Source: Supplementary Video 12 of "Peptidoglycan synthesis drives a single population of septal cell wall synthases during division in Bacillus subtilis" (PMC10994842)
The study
The authors image single molecules of PBP2B, a transpeptidase of the cell division machinery that builds septal cell wall, in live B. subtilis, and ask how it moves around the septum, how this relates to FtsZ, and how the synthesis complex is organised.

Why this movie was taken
It is an example used to follow the position and brightness of labelled PBP2B spots over time. One division septum is shown in a cell (strain SH147: HaloTag-PBP2B, GFP-FtsZ, Δhag) held upright in an agarose micro-hole, so the septum lies in the imaging plane. Minimal medium, 30 °C, no antibiotic treatment. The grey signal is HaloTag-PBP2B, sparsely labelled with JFX554 dye (100 pM), so not every copy of the protein is visible; GFP-FtsZ is not shown. Single panel, 561 nm ring-HiLO illumination, 500 ms exposure, one frame per second; printed clock (min:s) runs 00:00 to 02:28. Scale bar 1 µm.

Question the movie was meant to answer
How do the position and fluorescence intensity of labelled PBP2B spots at the septum behave over time?

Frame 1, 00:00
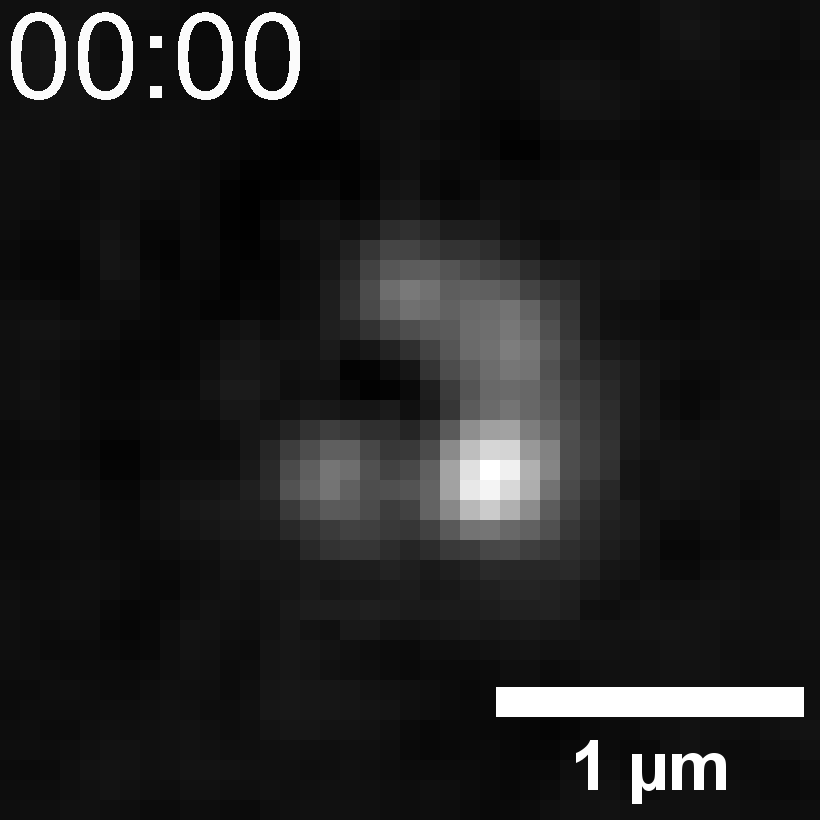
This B. subtilis cell is dividing by building a cross-wall inward from its side wall, and because it stands upright, we look along its axis at the septal ring. FtsZ filaments treadmill on the inner face of the membrane and organise the division machinery. On the outer face, PBP2B, a membrane-anchored transpeptidase, crosslinks new peptidoglycan, working with the glycosyltransferase FtsW, which polymerises the glycan strands. From other work, septal synthases can move processively around the ring, and how far FtsZ treadmilling or synthesis itself drives that motion has been debated. Following single PBP2B spots tests this: position reports movement or pausing, and intensity reports roughly how many labelled copies travel together, as well as bleaching or departure.

At the start, labelled PBP2B already sits around part of a ring roughly 0.7 µm across, so this septum has probably begun to constrict. One spot peaks at a little over twice the brightness of the others, suggesting about two labelled copies within one diffraction-limited region, either in a shared complex or merely close together. A dimmer spot lies across the ring, and an arc of weaker, overlapping signal joins the rest. The gaps do not mean PBP2B is absent, since most copies are unlabelled. A single frame cannot yet show motion.

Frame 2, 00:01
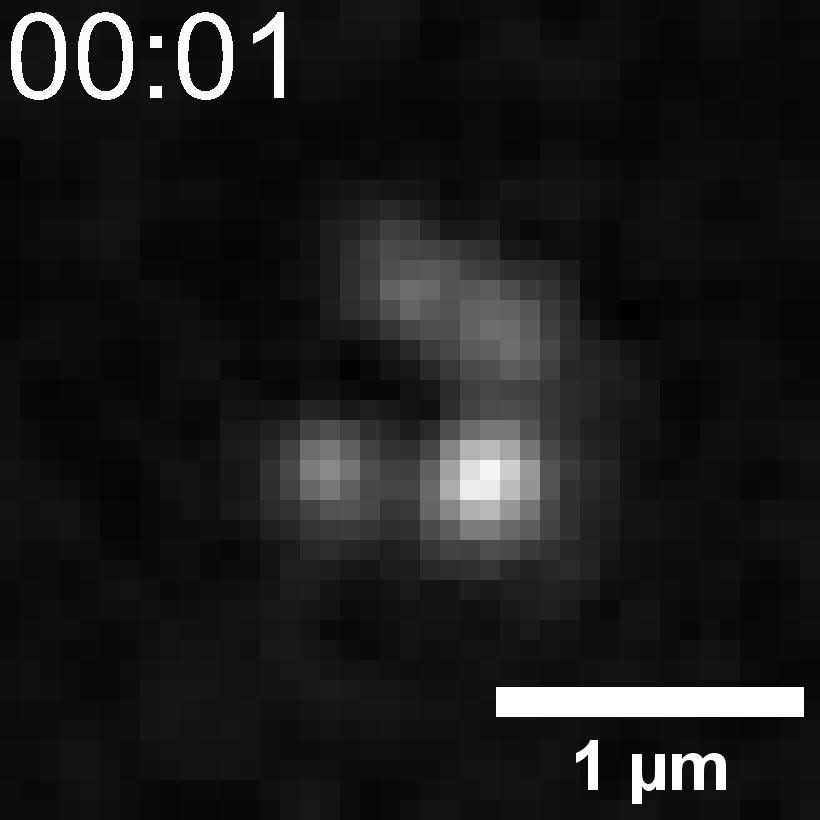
At least two of the PBP2B populations stay bound to the division machinery over this second. The brightest spot and the dimmer one across the ring both remain compact and within about 40 nm of where they were. A freely diffusing PBP would cover far more ground: in B. subtilis the fast-moving PBP fraction diffuses at about 0.5–0.6 µm²/s [PMC11940910], enough to spread over the whole ring during the 500 ms exposure. These molecules are therefore probably held in septal complexes. That does not mean they are paused: synthases moving at tens of nanometres per second, as reported in other work, would shift by only a few tens of nanometres here.

Both spots keep nearly the same brightness, so neither shows a clear loss of labelled copies. The weaker arc now looks like two patches, with less signal linking it to the brightest spot. A labelled molecule there may have bleached, left or shifted, but one frame cannot separate this from flicker.

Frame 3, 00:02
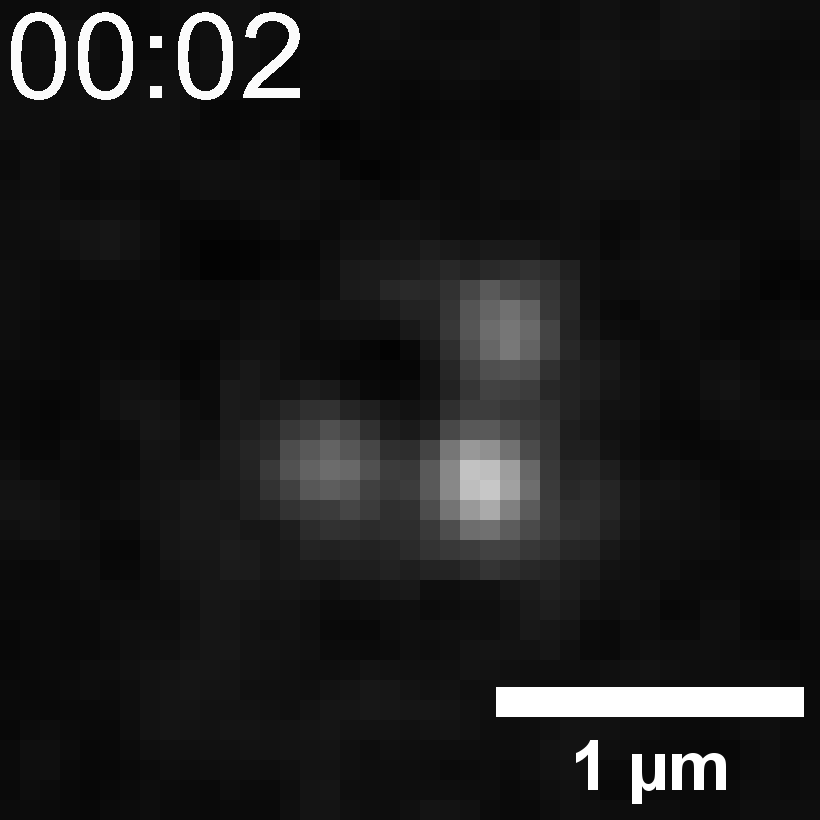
One labelled PBP2B population has dropped out of the ring within a second. Of the two patches in the weaker arc, the one farther from the brightest spot is almost gone, while its neighbour stays in place as a compact spot of about the same brightness. The lost signal therefore did not simply join that neighbour, and nothing comparable appears elsewhere on the ring. Sliding there would also have meant covering about 0.3 µm in a second, much faster than the tens of nanometres per second reported for septal synthases. Either the dye bleached, probably on one or very few labelled copies, or PBP2B left its complex and diffused away too fast to form a spot. The patch's smeared shape a second ago is compatible with a loosely held molecule, but does not settle this.

The three remaining spots are still within about a pixel of their earlier positions, supporting stable binding. The brightest is somewhat dimmer, but by less than the signal of one weak spot, so this may be flicker.

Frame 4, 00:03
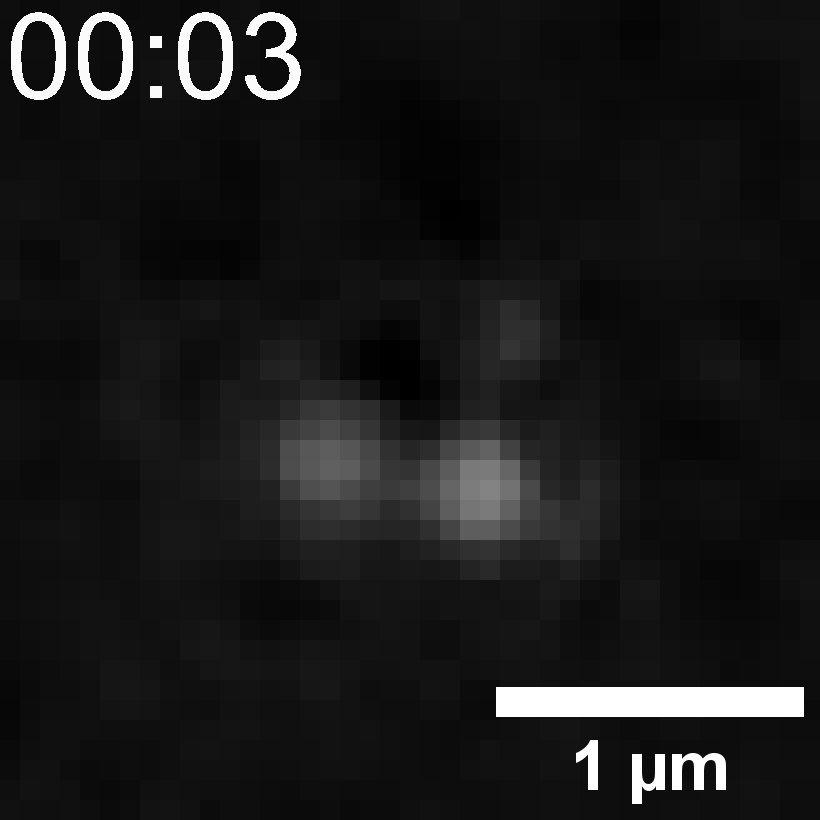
A second PBP2B population has lost most of its labelled copies, and the largest one now looks like a single weak spot. One of the two dimmer spots falls to a faint remnant in the same place, while the brightest drops by more than a third. Since 00:01 it has lost about half its peak, roughly the signal of one weak spot. The third spot barely changes, so a general fall in illumination or focus is unlikely, although a slight tilt could still dim one side.

The lost signal did not move into the brightest spot, which dimmed at the same time, and no new spot appears elsewhere. Separate bleaching events, or PBP2B leaving its complexes, are the likelier causes. For the brightest population, going from about two labelled copies to one is the simplest reading, with the in-between level at 00:02 a loss partway through that exposure, though later frames must show that it stays dim.

The dimmer survivor has shifted about 60 nm along the ring since 00:00, always in the same direction, a first hint of movement at roughly 20 nm/s. It rests on four frames, and cell drift could contribute. The brightest spot's centre cannot yet be judged, because fading neighbours overlap it.

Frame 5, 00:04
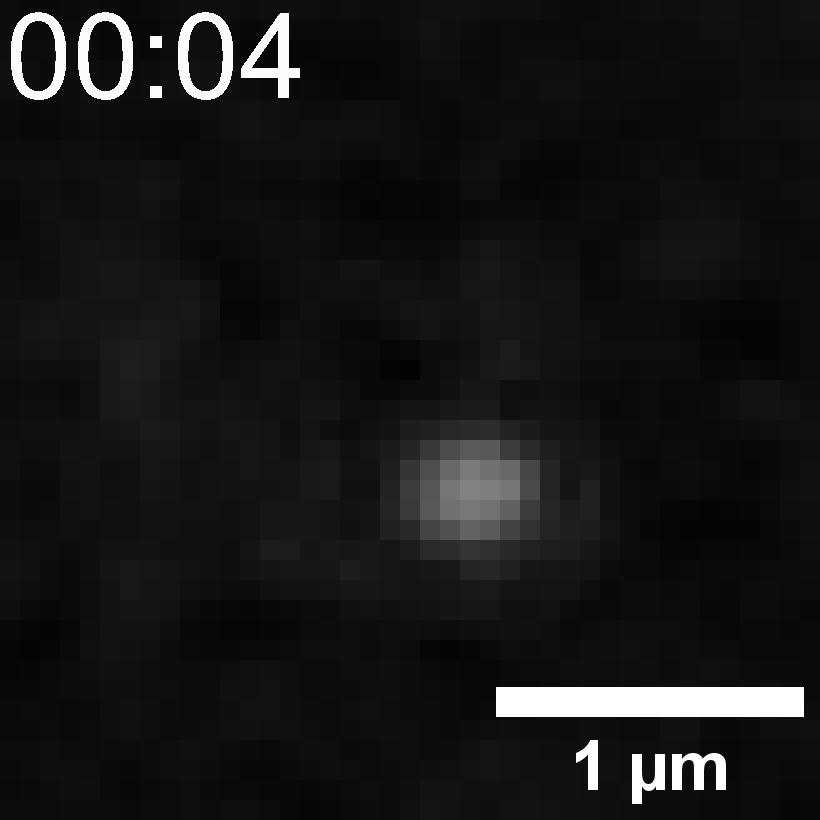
PBP2B labelling at this septum is now down to one clear spot. The neighbour about 0.5 µm away, nearly steady a second ago, has fallen to background, and the faint remnant across the ring has gone too. Such an abrupt loss from a steady level suggests one or very few labelled copies, lost by dye bleaching or by PBP2B leaving its complex. It did not merge with the survivor, which gained no clear brightness. The septum has not necessarily lost its synthases, since bleached and unlabelled copies are invisible.

The survivor holds the lower brightness it reached a second ago, which supports a real loss of labelled copies then rather than flicker. It is now only about one and a half times as bright at its peak as the lost neighbour was, so it may carry just one or two labelled copies. Its centre has shifted less than half a pixel, too little to tell slow movement from pausing, but it can now be followed without overlap.

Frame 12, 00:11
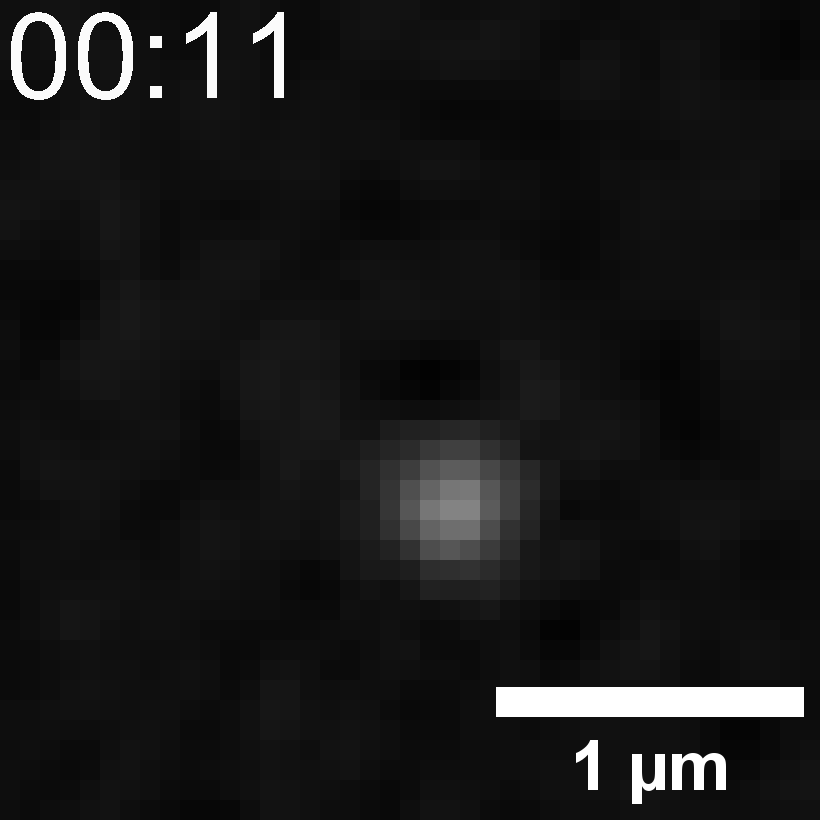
The remaining labelled PBP2B is creeping along the septum, well beyond frame-to-frame jitter. Its centre has shifted about 80 nm in seven seconds, in a nearly constant direction, while single positions scatter by only about 10 nm. That averages roughly 11 nm/s, and the direction follows the ring's curve as judged from the starting spots. Slow, directed movement of a membrane-bound synthase complex is therefore plausible, whereas free diffusion would have carried it away. This is slower than FtsZ treadmilling in B. subtilis, whose median speed in constricting rings is about 28 nm/s [PMC8079713], and resembles the roughly 9 nm/s of actively synthesising septal synthases in E. coli [PMC9525312]. One short track cannot identify what drives it. Drift of the cell also remains possible, because no second spot is left as a reference.

The spot stays compact and nearly constant in brightness, so the complex keeps its labelled copies while it moves. The earlier losses have not continued, and no new labelled PBP2B has visibly joined the ring.

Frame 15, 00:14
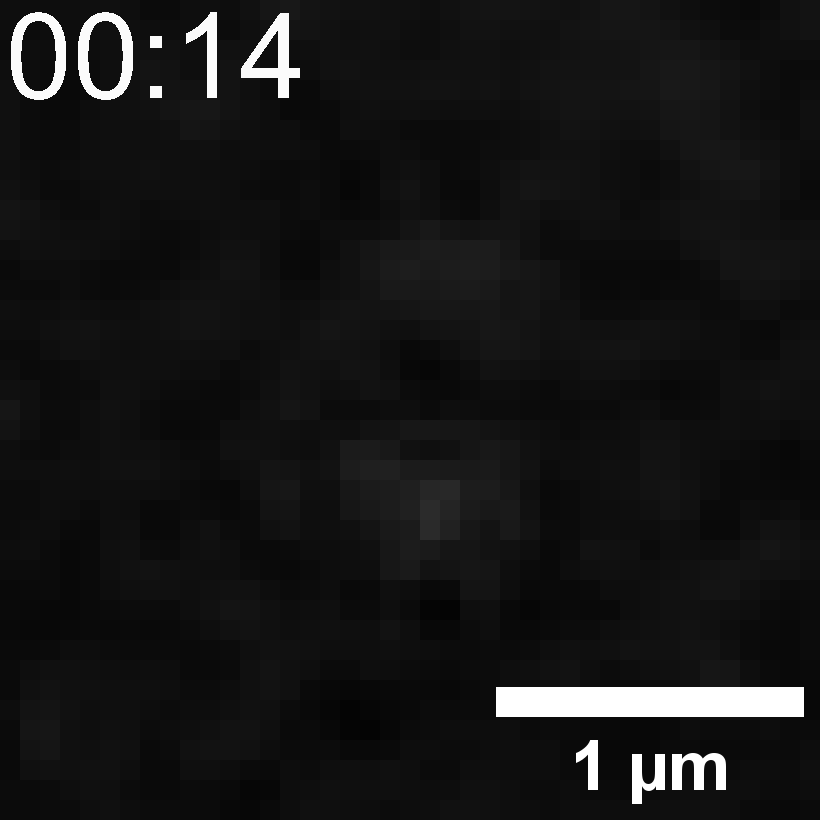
The last clearly visible labelled PBP2B has now disappeared from this septum, ending the track. It held nearly steady brightness through 00:13, then fell within a second to a faint remnant at almost the same place. That single drop, with no lasting intermediate level, favors one labelled copy over the two I allowed earlier, because two dyes would usually bleach in separate steps. A complex carrying two labelled copies could still leave all at once. Bleaching partway through the exposure could explain the remnant, as could a weakly labelled neighbour or background.

No comparable spot appears elsewhere on the ring, so the complex did not simply slide along it. Bleaching and release, followed by fast diffusion, remain indistinguishable.

Before vanishing, PBP2B moved about another 30 nm in the same direction, so it shows no sign of stopping: over the whole track from 00:04 it covered about 110 nm along the ring at roughly 11 nm/s. Cell drift is still not excluded. It stayed bound for at least 13 s, a lower limit if the dye bleached. Unlabelled synthases may still be working here.

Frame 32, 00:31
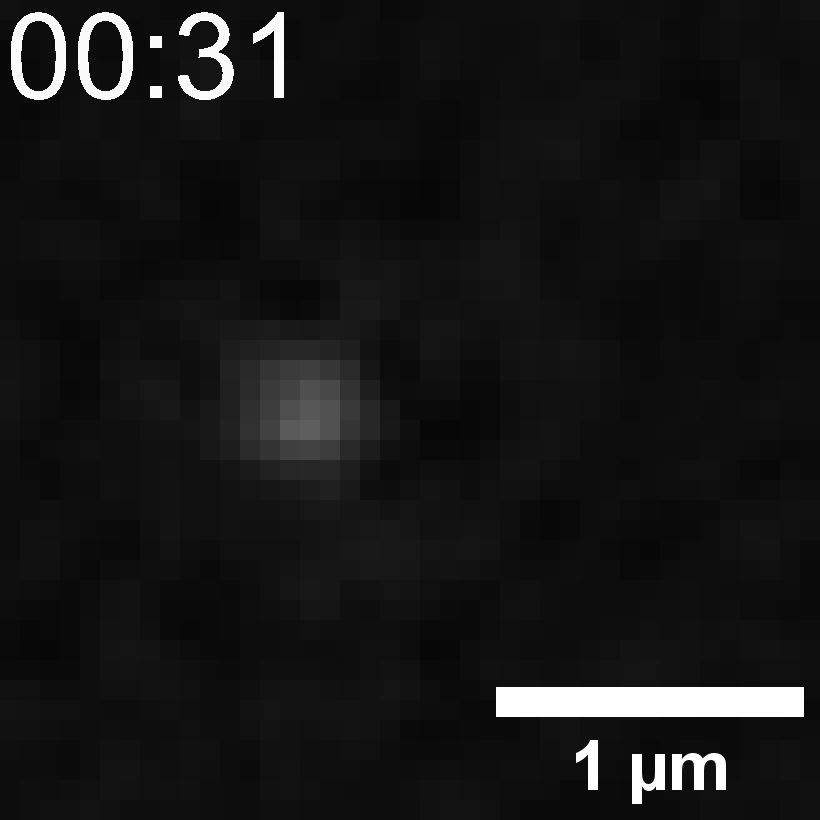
A labelled PBP2B has probably just been captured by the division machinery. The septum stayed dark in the sampled frames from 00:17 to 00:28, then a compact spot appeared by 00:31, about 0.5 µm from where the last one vanished. Because it holds a tight shape through the 500 ms exposure, this molecule is more likely bound than freely diffusing. A likely source is the unbleached pool elsewhere in the membrane, where fast-moving copies blur into background until a septal complex holds them. Recovery of a dye from a dark state, on a PBP2B already bound here, would look the same.

If it is an arrival, the septum is still exchanging synthases even when no labelled copy is visible. The spot also shows that this plane can still be imaged, making lasting focus loss a poor explanation for the earlier disappearances. The faint remnant at 00:14 was gone by 00:17, which fits bleaching or departure partway through that exposure. One frame cannot yet show movement, binding time or copy number.

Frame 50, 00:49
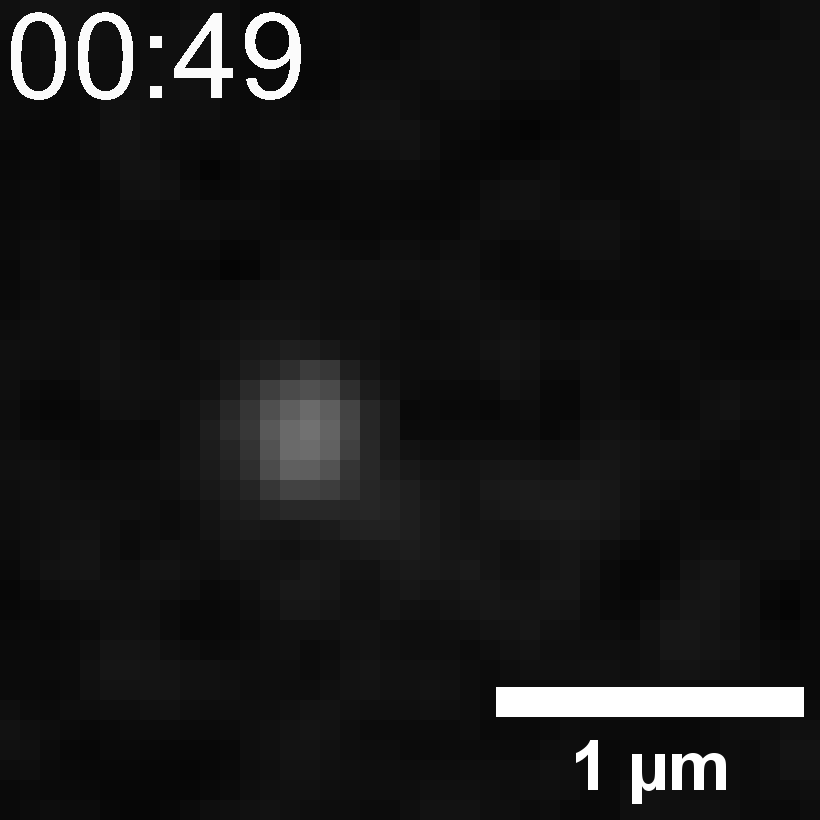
The newly visible PBP2B has stayed in the septal machinery for at least 18 s, so the 00:31 signal was stable binding rather than a brief encounter. The molecule remains one compact spot throughout, where free diffusion would have dispersed it. This does not settle whether it was captured then or its dye recovered from a dark state.

Between about 00:34 and 00:43, PBP2B shifts roughly 1.5 pixels (about 100 nm, near 10 nm/s), then holds position within error through 00:49. Slow movement followed by a pause is plausible, perhaps a synthase alternating between active and stalled states, but cell drift could also produce it, with no second spot as a reference. The net shift since 00:31 is only about a pixel.

PBP2B brightness rises slightly after 00:31, then fluctuates without a sustained step. Appearance partway through the first exposure could explain that rise, as could flicker, so there is no clear evidence of another labelled copy joining or leaving.

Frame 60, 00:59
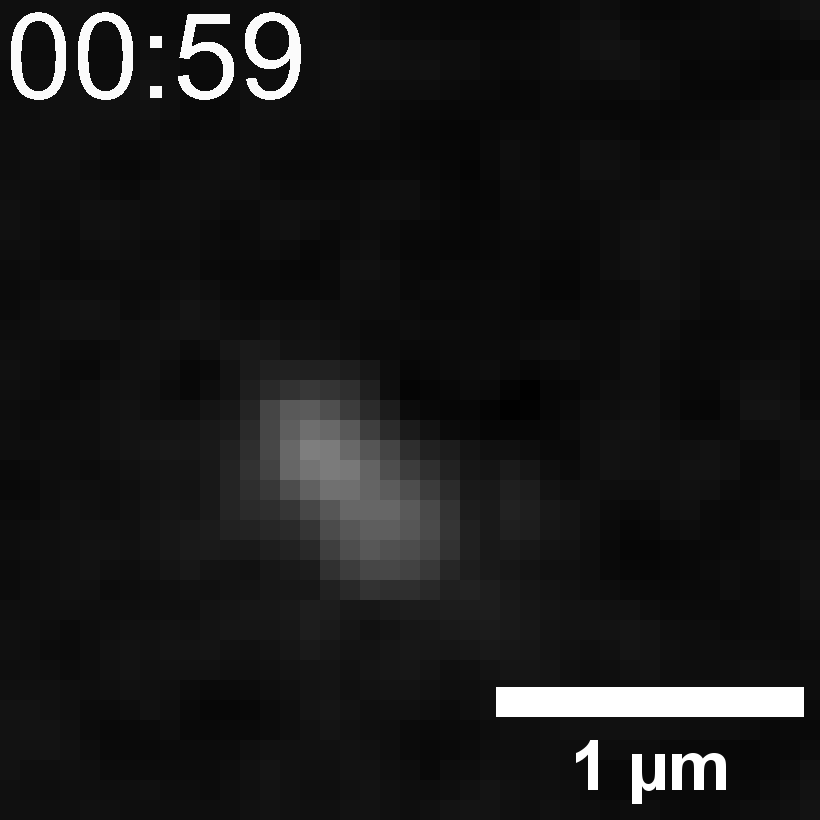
A second labelled PBP2B has probably joined the septum beside the first. A faint shoulder at 00:58 becomes a clear new spot at 00:59, about 0.35 µm from the existing one and partly overlapping it. The original population keeps roughly its earlier brightness while the combined signal nearly doubles, so this is neither one molecule smeared by rapid movement nor one complex dividing its label. The new spot is nearly as bright, consistent with a similar labelled copy number, perhaps one each. Capture from the diffusing membrane pool or dye recovery could explain it; fainter, intermittent signal nearby before 00:58 is too close to background to distinguish them.

The first PBP2B did not stay paused. From 00:49 to 00:57 it crept about 45 nm farther along the ring in the same direction as before, near 5 nm/s, while single positions scatter by about 10 nm. Slow cell drift could still mimic this. It has now been visible for at least 28 s. Its slight shift toward the newcomer at 00:59 may partly reflect overlapping signals. If both persist, their spacing can finally help separate synthase movement from cell drift.

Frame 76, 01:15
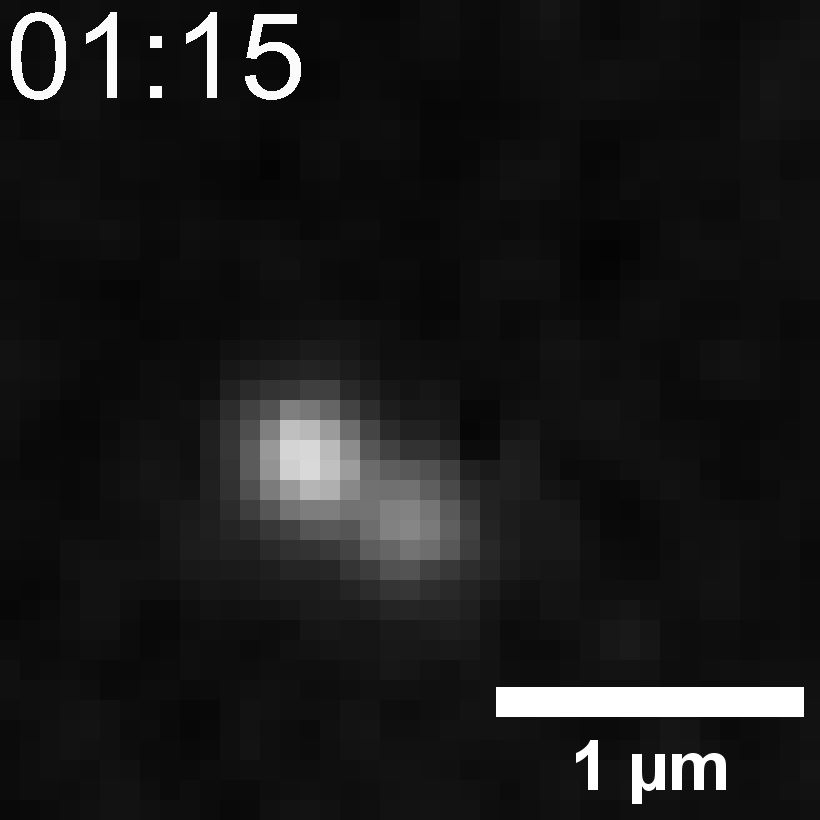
The two labelled PBP2B populations are slowly separating, the clearest sign so far that a septal synthase complex moves relative to its neighbour. Their spacing grows from about 0.35 µm at 01:02 to 0.41 µm at 01:15, roughly 5 nm/s. The newcomer accounts for nearly all of this, creeping about 75 nm along the ring at 6–7 nm/s while the older one, at about 1 nm/s, is almost stationary. Uniform cell drift cannot change their spacing, and a turning cell would carry both spots around together, so neither explains this separation, although a slight tilt could contribute. One nearly stalled and one slowly moving complex fits best. The newcomer's 16 s persistence also supports stable binding.

Between 01:14 and 01:15, the older spot doubles in brightness without resolvable displacement, while its neighbour barely changes. That excludes a general rise in illumination and a merger of the two. Another labelled PBP2B has probably been captured there, or a dark dye recovered, in the same complex or merely close by. Later frames must show that the step lasts.

